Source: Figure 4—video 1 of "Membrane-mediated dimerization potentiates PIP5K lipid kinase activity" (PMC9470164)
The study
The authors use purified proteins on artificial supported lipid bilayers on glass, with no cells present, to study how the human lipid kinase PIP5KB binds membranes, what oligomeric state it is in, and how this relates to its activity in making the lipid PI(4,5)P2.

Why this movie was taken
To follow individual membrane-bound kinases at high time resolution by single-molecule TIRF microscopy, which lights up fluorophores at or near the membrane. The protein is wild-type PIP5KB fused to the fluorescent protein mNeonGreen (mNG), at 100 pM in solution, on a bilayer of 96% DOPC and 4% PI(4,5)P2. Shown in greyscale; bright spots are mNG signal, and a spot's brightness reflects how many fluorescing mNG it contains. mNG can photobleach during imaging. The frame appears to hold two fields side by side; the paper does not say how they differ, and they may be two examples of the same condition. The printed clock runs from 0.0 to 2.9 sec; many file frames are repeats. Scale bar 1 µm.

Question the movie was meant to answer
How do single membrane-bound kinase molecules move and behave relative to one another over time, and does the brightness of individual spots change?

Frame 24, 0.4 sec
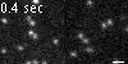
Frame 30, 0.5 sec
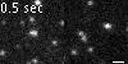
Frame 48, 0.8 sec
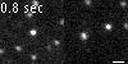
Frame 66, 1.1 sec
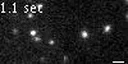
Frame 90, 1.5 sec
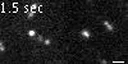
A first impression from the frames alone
A full merge-and-part cycle with mNG signal conserved: two resolved kinases become one bright particle, then two again. Frames: two resolved kinases (0.4 s) become one compact, roughly double-intensity spot (0.5-1.1 s), which broadens at 1.2 s and resolves into two particles of similar brightness from 1.3 s. Signal roughly adds on merging and divides on parting, so bleaching, landing or unbinding do not easily explain it. Inference: one weak membrane dimer lasting about 0.7 s, caught forming and dissociating at a density far below that reported for appreciable dimerization. Overlap of two slow kinases within the resolution limit remains possible, and the brightest points are clipped.

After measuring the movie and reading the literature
Two lipid kinases pair up, then part
In one filmed event, two single kinase molecules sliding on an artificial membrane meet, stay together as one doubly bright and nearly still spot for about half a second, and separate again; the paper made this movie to show such reversible pairing and circles this very spot in its figure.

The decisive tests, the dimer-breaking mutant D51R at matched density and a direct measure of contact, cannot be run with the material supplied. What follows therefore shows a meeting and a parting, and infers binding.

PIP5KB is a lipid kinase thought to work better as a pair. In 1 of 1 event examined, two single kinases start 1.4 um apart, close to 0.26 um at 0.5 s, form one spot, and are 0.42 um apart again at 1.3 s and over 1 um by 2.1 s. Summed brightness stays near twice a single spot before, during and after, and both partners survive, so bleaching, landing and unbinding are ruled out. Only 30 frames are distinct. The compact phase is about 0.4 s; only two frames are as narrow as one emitter, and the spot is widening by 1.0 s.

Is it binding or chance? While merged, the pair's centre moves about 7.6 times less in mean-square terms than when apart. Simulated molecules that do not bind, at the mobility measured here, stay this close this long in about 1% of cases, but in 5-11% if mobility were two to three times lower. In a sparser movie of the same kinase, close pairs overlapped for one frame in 2 of 2 merges, against seven frames here. These numbers favour pairing, yet come from an example chosen by the authors.

One measurement goes the other way. The second right-field pair, which the paper also circles as a dimer, reopens to 0.42 um at 1.2 s and its centre slows only about twofold. Clear slowing is thus seen in 1 of 2 right-field pairs. The left-field bright particle stays in place even after losing half its signal, so a sticky patch remains possible.

The paper already holds this finding. Figure 4J, row 'mov 2', is this field, with this spot circled at 0.6-1.2 s and no longer at 1.4 s. The text says monomers merge, persist 1-2 s, then bleach or dissociate, and that D51R does not. The first reader's remark about density is mistaken: 4.8% dimers are reported at 0.2 per um2. The nearest other work opened shows dopamine receptors doing the same for about 0.5 s.

Verdict: the event is real, its reading as a weak dimer is likely but unproven here, and it is what the movie was published to show.

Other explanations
Chance overlap below the resolution limit, about 12%. For: D51R still gives 0.9% bright particles, which the paper calls crossing paths; the second right-field pair stays within 157-421 nm for a second while reopening, which shows that close company without stable fusion occurs; the example is chosen. Against: the slow centroid, the simulation, and 1-frame overlaps in the sparser movie.

Local sticky or slow membrane patch holding two kinases without contact, about 7%; untested. For: merged spot almost still; left-field particle also stays put, even after losing half its signal. Against: both partners here move on after parting.

Bleaching, blinking, landing or unbinding, under 1%: two partners are seen before and after with conserved signal. True bleaching in the left field goes from 4263 to 1834 between 2.2 and 2.3 s with no second spot.

Display artefact, under 1%: censored fits on the 30 distinct images keep the result.

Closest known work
PMC9470164 (source, opened): same event, movie and interpretation. It quotes lifetimes of 1-2 s; this event lasts about 0.4-0.7 s.

PMC5018964 (opened): dopamine D2 receptors in cells merge with intensity doubling and part again, lifetime about 0.5 s in 120 dimers; a monomer control overlaps for 0.22 s. Same kind of event, different protein.

PMC11405805 (opened): later PIP5K paper; cites dimerization above about 100 molecules/um2; passages read show no merge-and-part imaging.

PMC6307816 (not opened, abstract only): transient homodimers of EGFR and beta-2 adrenergic receptor in living cells.

Left as new: only per-event numbers (separation, brightness, centroid mobility) for one published event.

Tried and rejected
Clipping as the cause of apparent compactness: rejected with censored fits. Refuter 'more than 100 nm apart throughout': not met at 0.7 and 0.9 s by width, but fits put 6 of the 7 frames at 0.5-1.1 s above 100 nm, with poor precision below 200 nm. Generalizing the slow centroid to merged pairs: not supported, the second pair slows only about twofold. Bright run in the Ax647 movie: already bright when it appears, not a merge. The reader's 'density far below that reported for appreciable dimerization': wrong, the paper reports 4.8% dimers at 0.2/um2, near this movie's 0.15 spots/um2.

